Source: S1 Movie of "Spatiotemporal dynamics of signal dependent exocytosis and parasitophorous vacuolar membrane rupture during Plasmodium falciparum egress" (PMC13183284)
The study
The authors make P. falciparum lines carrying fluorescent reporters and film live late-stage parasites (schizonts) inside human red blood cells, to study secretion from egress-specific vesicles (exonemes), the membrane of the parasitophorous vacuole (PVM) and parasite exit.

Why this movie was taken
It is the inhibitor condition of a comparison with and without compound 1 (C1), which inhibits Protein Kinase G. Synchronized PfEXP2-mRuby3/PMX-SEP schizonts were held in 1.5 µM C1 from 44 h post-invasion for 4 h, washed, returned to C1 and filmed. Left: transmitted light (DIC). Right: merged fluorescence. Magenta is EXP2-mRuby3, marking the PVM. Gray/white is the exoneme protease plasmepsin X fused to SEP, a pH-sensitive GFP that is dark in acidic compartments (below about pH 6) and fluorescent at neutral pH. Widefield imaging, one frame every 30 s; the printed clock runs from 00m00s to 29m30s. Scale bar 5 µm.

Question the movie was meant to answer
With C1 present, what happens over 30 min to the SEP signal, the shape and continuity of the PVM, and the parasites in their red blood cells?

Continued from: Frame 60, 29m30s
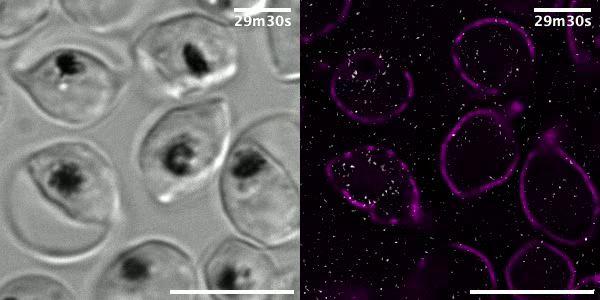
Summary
Each schizont lies inside a vacuole bounded by the PVM, within a red cell that still holds host cytoplasm. In other work, Protein Kinase G triggers exoneme discharge (PMC3649973), and the released proteases set off breakdown of both membranes. With C1 present, no followed cell reached that breakdown between 00m00s and 29m30s. Vacuoles stayed enclosed, host cytoplasm persisted, haemozoin stayed compact and no merozoites separated or escaped.

Most apparent change came from cells drifting and rolling. In the incoming cell, the PVM repeatedly alternated between angular with EXP2 gaps and rounder and closed (gap at 11m30s, closed at 13m00s; gap at 21m30s, closed at 22m00s). These reversals fit tilt rather than rupture. EXP2-rich PVM extensions came and went with rotation, including hollow rings at 00m00s, 08m30s, 23m00s and 29m00s. The central cell's EXP2 was beaded from the start, without a trend, around a sharp-edged vacuole. PMX-SEP-channel specks averaged about three times the medium in the central and folded cells, fluctuating without a clear sustained rise.

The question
The movie answers this partly. It is clear on the parasites: all followed schizonts remain inside their red cells through 29m30s, without lysis or release. On the PVM, no vacuole is seen to change lastingly from angular to round. The round neighbour is round throughout; another Protein Kinase G inhibitor can leave schizonts with rounded vacuoles (PMC11731718), so it may already have rounded. Continuous EXP2 at 16m30s and 19m30s supports integrity in the incoming cell. Gaps in the round and folded cells lie on or near the haemozoin side. In a schizont without arrest (S3 Movie), a similar gap closed into a full ring before the real rupture, so a gap alone is not an opening. Integrity is least certain in the beaded central cell and the poorly focused teardrop cell. PMX-SEP shows no sharp, sustained increase, but faint specks at 19m30s, and a late high at 29m00s to 29m30s, cannot exclude limited discharge.

In the companion movie without C1 (S2 Movie), two schizonts release merozoites by 13m30s, with PMX-SEP tens of times above the medium, although display settings may differ. That contrast supports the arrest being due to C1, but some S2 schizonts also stay dark and intact, so parasite maturity matters. Washout of the same cells would test both.

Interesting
1. Several schizonts carry EXP2-rich PVM extensions, some hollow, at vacuole corners (00m00s, 08m30s, 23m00s, 29m00s). They may store membrane or anchor the vacuole to host structures. I am confident they exist, but not of their function. Volume imaging or correlative electron microscopy, with and without C1, could show their connections and whether arrest enlarges them.

2. EXP2 is most beaded in the central cell, less so in the round neighbour and nearly smooth in the incoming cell (16m30s, 29m30s). EXP2 may cluster in PVM domains, or vacuoles may differ in age. An intact, PMX-SEP-dark schizont without C1 is also beaded (S2 Movie), so beading need not mean rupture or come from C1. The difference is real; its cause is unknown. A second PVM marker and super-resolution imaging would separate clustering from gaps.

3. PMX-SEP-channel signal depends on which face is in focus. The incoming cell is bright on arrival (06m00s), near the medium by 07m30s, briefly bright at 09m30s, then mostly dark; the round neighbour also fades and partly recovers. The specks ring the haemozoin, as PMX-SEP does in S2, so some is probably real PMX-SEP: not yet acidified, slightly leaked, or mixed with autofluorescence. Confidence is moderate. Parental parasites lacking SEP, together with ammonium chloride to neutralise exonemes, would identify the signal and reveal how much PMX-SEP each schizont holds.

